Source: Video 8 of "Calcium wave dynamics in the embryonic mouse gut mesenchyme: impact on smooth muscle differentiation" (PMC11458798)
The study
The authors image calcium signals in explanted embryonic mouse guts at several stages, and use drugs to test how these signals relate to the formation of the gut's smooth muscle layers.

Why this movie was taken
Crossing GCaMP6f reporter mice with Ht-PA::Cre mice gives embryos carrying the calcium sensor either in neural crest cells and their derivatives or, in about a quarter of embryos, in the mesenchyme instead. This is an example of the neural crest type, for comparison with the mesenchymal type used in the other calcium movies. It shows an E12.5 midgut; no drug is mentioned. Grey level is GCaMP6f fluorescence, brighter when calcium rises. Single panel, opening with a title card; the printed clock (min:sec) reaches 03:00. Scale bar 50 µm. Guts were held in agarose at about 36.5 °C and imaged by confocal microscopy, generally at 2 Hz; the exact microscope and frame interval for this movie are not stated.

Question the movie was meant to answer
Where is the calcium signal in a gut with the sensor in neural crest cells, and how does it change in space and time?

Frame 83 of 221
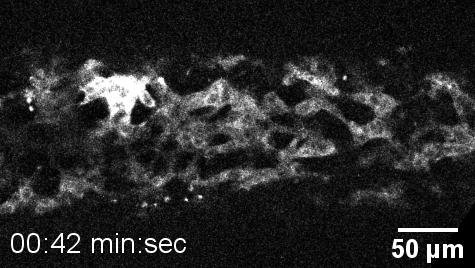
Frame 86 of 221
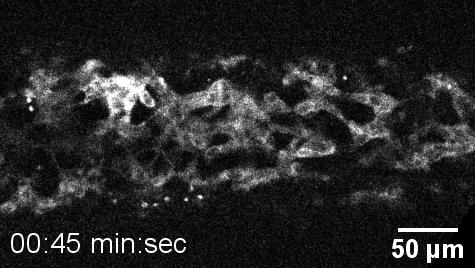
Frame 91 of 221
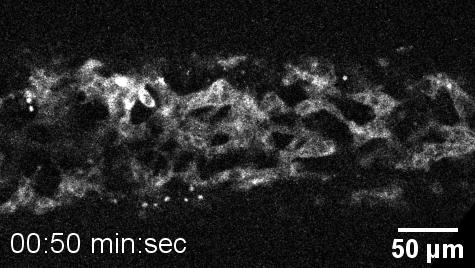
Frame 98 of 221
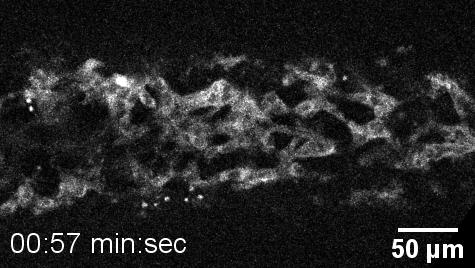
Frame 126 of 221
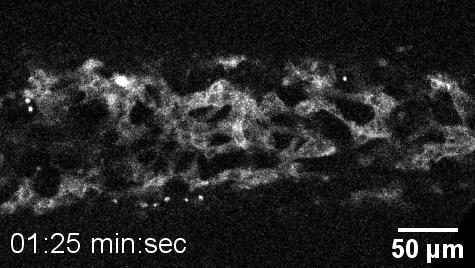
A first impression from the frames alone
One flank site fires repeatedly, while most of the network stays quiet. The same small spot, within a few micrometres, is bright at about 00:41–00:50, weakly at 01:06, strongly at 01:57 and strongly again at 02:43–02:47. The notes treat most of these as separate events. The strong rises are roughly 45–75 s apart. This could be a cell with its own slow calcium oscillator (store refilling, T-type entry), so the absence of a network rhythm could hide single-cell rhythms. Known: E11.5 crest cells show transients that need T-type channels and stores. Inference: the site is one cell. Three or four events are too few to establish a period.

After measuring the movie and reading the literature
One gut nerve-precursor spot lights up three times
In one three-minute recording of nerve-precursor cells in an embryonic mouse gut, a small patch flashes with calcium three times, not four; whether it is one cell is unsettled, and three flashes neither show a rhythm nor exceed what chance would give somewhere in the field.

What could not be tested comes first. There is one gut, one site and three minutes, no drug and no second neural-crest movie. Cause, cell identity and repeatability are therefore untested.

The movie shows enteric neural crest cells in an E12.5 mouse midgut. The first reader proposed that one flank spot fires four times and may be a cell with its own slow clock.

Three of the four events hold. A fixed region at the outer tip rises strongly with onsets near 0:37, 1:53 and 2:41, for 16-18 s at half height. The gut does not move. The first rise follows the neighbouring flare by about 14 s and forms a separate island, so it is not glare; the other two have no flare. The weak 1:06 flash is centred about 4 µm away. There the neighbouring spot exceeds the tip (78 against 46 grey levels), the reverse of the first event (30 against 107). At least two spots can therefore act independently.

Is the tip one cell? The measurements disagree. For one cell: all three footprints share the tip, lie within one another and cover only 32-78 µm2 at half height. For several: the lower part nearly triples while the tip, clipped on the display, hardly changes; the upper-left part leads by 2-3 s in both testable events; haze appears outside the strip. My first estimate of threefold growth was inflated by an unequal mask; it is about twofold. An intracellular wave in one long cell would look similar.

Is it a rhythm? Two intervals, 76 and 48 s, cannot show one; 38% of random triplets are as even. Over 180 cell-sized regions events average 0.52 per three minutes with Poisson-like scatter, and a region with four would arise about 30% of the time. Other box sizes and thresholds gave no excess. This test is weak: five events in a region were needed to stand out, an injected 30 s rhythm was mostly missed (1 of 6), and at high thresholds even this site dropped out. It fails to support a clock without excluding one.

The source paper calls this activity local, uncoordinated sparks; none of the figures viewed plots it. The nearest paper opened, PMC12876838, describes mostly asynchronous single-cell crest transients with occasional spread to neighbours, measured as frequency per cell-sized region. Repeated firing of a crest cell is thus expected, and only the timing of three events at one tip is left as new.

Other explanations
1. One cell recurring at random at the tip, D being its neighbour: tip shared by 3 of 3 events, nested, cell-sized footprints. Against: B nearly triples while A (clipped) barely changes; C leads by 2-3 s; haze outside the strip. About 45%; included in the best explanation.
2. Several touching cells recruited together, possibly small intercellular spread: order C, then A, then B and D in 2 of 2 testable events, roughly 14 µm in 3 s (inference on speed). Against: the same order could be an intracellular wave in one elongated cell; out-of-plane light mixes in. About 40%; included in the best explanation.
3. One cell with its own slow oscillator (first reader): 3 usable events, 2 intervals, 38% as even by chance. Not shown, not excluded; about 10%. T-type entry and store refilling untested, no drug.
4. Triggered by the neighbouring surge: first event only (1 of 3), about 14 s after the core; the other 2 have no surge.
5. Glare, drift, focus or display artefact: under 5%.

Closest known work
PMC12876838 (opened): nearest. GCaMP6f crest cells, E10.5-E12.5; mostly asynchronous, non-propagating single-cell events, occasional radial spread to neighbours, counted as peaks and frequency per cell-sized region; called oscillations that need T-type channels, IP3 stores and Cl- channels, driven by EDN3/EDNRB. Same: a frequency per region assumes repeated transients. Different: drug data mainly E11.5 ileo-cecal; I saw no test of single-cell regularity in the passages read. Left as new: only the timing of 3 events at one E12.5 midgut tip.
PMC11363105 (opened): TTX-resistant spontaneous activity, E11.5 ileum, cell-sized regions. Same kind, other stage and region.
Hao et al. 2017 Dev Biol (not opened; known through those two papers): crest calcium activity E11.5-E14.5, purinergic waves.
PMC4370736 and PMC8534573 (search abstracts only): crest ion channels at E11.5; oscillations in cochlear nucleus neural stem cells.

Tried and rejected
Drift, splices and glare as causes. Counting 01:06 as the same spot: centroid, D/A ratio and NMF differ, though A rises weakly. The oval at (147,97) as the site: separate, fires once. Threefold footprint growth: withdrawn, partly caused by my unequal mask; twofold on one mask. D already active at 6-11 s: withdrawn as evidence; that early event is mainly at (161,97), +82 against D +62, and falls in another NMF component. Hot spot above chance: no excess, but low power. Pixel-level counts over-count at edges. Videos 1, 3, 5 as controls: muscle waves and segment cuts, unusable.

